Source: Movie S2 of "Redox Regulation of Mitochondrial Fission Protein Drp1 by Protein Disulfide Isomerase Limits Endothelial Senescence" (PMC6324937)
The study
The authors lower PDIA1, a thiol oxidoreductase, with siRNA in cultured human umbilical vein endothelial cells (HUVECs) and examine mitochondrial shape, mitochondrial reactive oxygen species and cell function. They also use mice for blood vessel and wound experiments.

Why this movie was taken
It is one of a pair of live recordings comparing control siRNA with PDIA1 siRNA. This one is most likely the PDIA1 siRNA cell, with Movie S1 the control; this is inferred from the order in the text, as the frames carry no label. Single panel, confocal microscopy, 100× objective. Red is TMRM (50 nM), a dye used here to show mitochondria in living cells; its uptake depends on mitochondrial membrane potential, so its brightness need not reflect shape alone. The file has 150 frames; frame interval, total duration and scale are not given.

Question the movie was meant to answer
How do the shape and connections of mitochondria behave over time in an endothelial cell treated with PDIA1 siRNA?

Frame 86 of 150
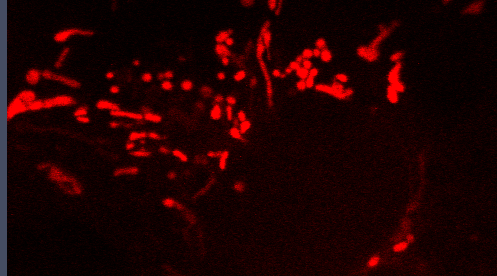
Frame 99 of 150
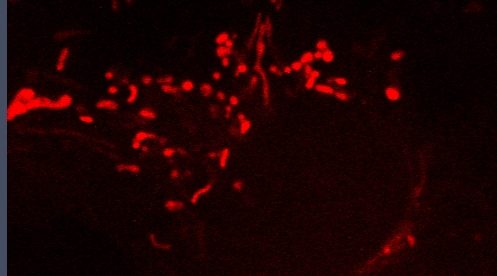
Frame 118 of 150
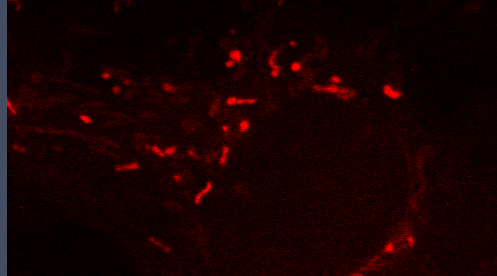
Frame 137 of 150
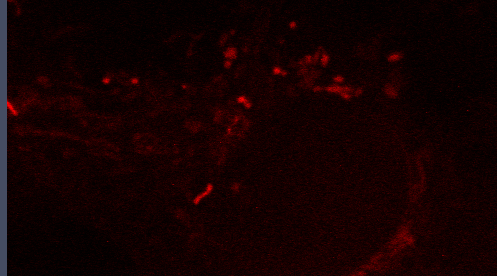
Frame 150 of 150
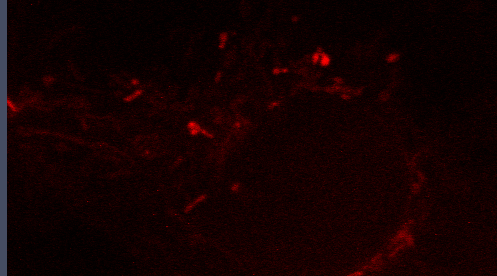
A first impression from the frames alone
A rod dark for about 30 frames reappears at the same site and tilt, but thinner and longer. Seen: the rod is bright in frames 111-115, lost by frame 118, faint at frame 145 and distinct at frame 150, in nearly the same position and orientation relative to the neighbouring beads. The returning body looks slimmer and longer. Inference: late repolarization, perhaps with recovery from a rounded or swollen form. Established: TMRM uptake needs membrane potential, so a true return means the inner membrane can seal again. The thinner outline could also come only from lower brightness, because the early signal is saturated.

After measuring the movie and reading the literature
A dim mitochondrion relights longer and thinner
In one cell, one short mitochondrion lost its voltage-dependent dye almost at once, stayed dim for about a minute, and then relit at the same place with a longer, thinner outline, so a mitochondrion that goes dark in this recording is not always gone for good.

The claim rests on one mitochondrion in one cell, and three tests it needs cannot be run here: a voltage-independent marker, depth stacks, and a change of light dose. A population test of the shape idea came out negative (99 losses, 24 returns; aspect P = 0.50).

TMRM is held by membrane potential, so a dark mitochondrion need not be a lost one. The cell is the one labelled siPDIA1 in Fig 3B.

The observation holds. The rod falls from 242 to 75 between frames 115 and 116 and to 51 by 117; it relights between 148 and 149. It was dim for 33 frames, about 66 s at about 2 s per frame. The bright return fills only the last two frames.

No bright rod is seen entering the site. An oblique ghost beats the 99th percentile of random placements in 7 of 7 frames before relighting (142-148), but in none of frames 116-133, where only averaged images and fits show a faint body. The fit failed in 119-123. A swap between dim neighbours therefore remains possible, at about 18%.

The outline differs: 13.0 px long and 6.6 wide just before loss, 19.2 and 4.8 on return. Dimming the old rod or brightening and clipping the new one does not reproduce this. Length exceeds every earlier value; the thinning is small against frames 103-108 (5.6 px). The tilt was not the same, 49 against 32 degrees. Rotation in depth could explain the length.

The outline was about 19-20 px long while still dim, so, if it is one organelle, full repolarisation did not cause the lengthening. It had also shortened while bright. "Recovery from swelling" is thus only partly supported.

Loss and return are common in this movie, though the counts are automated: 51 onsets, 31 of them after one to four dark frames, and 8 in the control. By eye, about 4 of 8 strips here and 2 of 5 in the control are clear in-place dips. With one cell each, nothing can be credited to PDIA1. Long returns were not shown in the control.

Light-driven reversible depolarisation is established for TMRM (PMC4244163) and is the likeliest driver; here that is inference. Shortening and re-elongation are known in axons (PMC4802380), and uncoupled HeLa mitochondria shorten (PMC5762872). What is left as new is one rod whose outline lengthened while dim.

Passages of the paper read do not mention relighting, and Fig 3B stops before this loss. The supplement reports no toxicity or pore opening; the late dye loss makes that worth rechecking.

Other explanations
Swap with another dim mitochondrion in frames 119-133: about 18%. For: fit failed at 119-123 and no frame of 116-133 beats the 99th percentile; fitted amplitude x length x width (my arithmetic) falls from about 2790 (116-118) to about 2100-2280 (124-132), is 2660 (133-136), 2220 (137-140), 3360 (145-148), so it is not constant. Against: averaged ghost stays near the site. A bright rod moving in is not seen.
Tilt in depth explaining the length change: about 35%. For: in-plane rotation accompanies it, single plane. Against: no direct test.
Focus loss as cause of dark period: about 5%; one-frame drop, two neighbours unaffected.
Saturation or low brightness as cause of the shape difference: under 5%.
Bleaching: could not relight; rejected for this object, though it may add to general dye loss.
PDIA1-specific effect: about 20%; S2 has 51 onsets and S1 8, but one cell each, unlike morphology, and S1 also flickers.
Duplicate frames: none.

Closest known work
Nearest, PMC4244163 (opened, passages): TMRM illumination at 2 s intervals causes reversible mitochondrial depolarisation in mouse myotubes, reduced by cyclosporin A. Same: dye loss and regain. Different: cell type, no outline followed in the passages read.
PMC4802380 (opened, passages): axonal mitochondria shorten and re-elongate during oxidation events. Same: shape cycle. Different: neurons, redox/pH sensors, no TMRM dark phase.
PMC9146742 (opened, passages): model of TMRM photon stress in heart cells, mean transient event 14 s; here 66 s.
PMC5762872 (opened, passages): CCCP-uncoupled HeLa mitochondria shorten without fission; here the outline lengthened while dim.
PMC3981180 (opened, passages): transient TMRM drops spread between contiguous mitochondria; resembles the joint rod-bead drop.
PMC8278022 (opened, but only a reference list returned). PMC10691360 (abstract only): photo-oxidative shortening and swelling.
Left as new: only that the outline lengthened during the dim phase, in one object, in an endothelial cell.

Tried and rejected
Came out against the reading: population comparison of losses and returns not significant. Fixed-template contrast below the 99th percentile in all 18 frames 116-133. 5 SD detection missed the ghost throughout 116-148. Local background fell from about 30 to 20, so I withdraw my earlier statement that haze rises.
The 51 onsets are automated and include errors. By dark frames: 23 one, 8 two to four, 10 five to nineteen, 7 twenty or more, 3 never bright before. Of the 7 long ones, seen by eye: one is this rod; two are the same branched body; (183,157) is weak; (249,101) shows a ghost before lighting but no clear earlier self; (69,29) looks like bright bodies moving; (133,94) follows passage of other bodies. In S2, about 4 of 8 checked strips are clear in-place dips. Shape after return elsewhere was mixed: length 16.7 to 14.2, 21.4 to 16.5, 15.5 to 14.0, but 9.5 to 10.2 and 27.7 to 28.5; several tracks failed.
Rejected as causes of the finding: saturation, dimness, drift, duplicate frames.

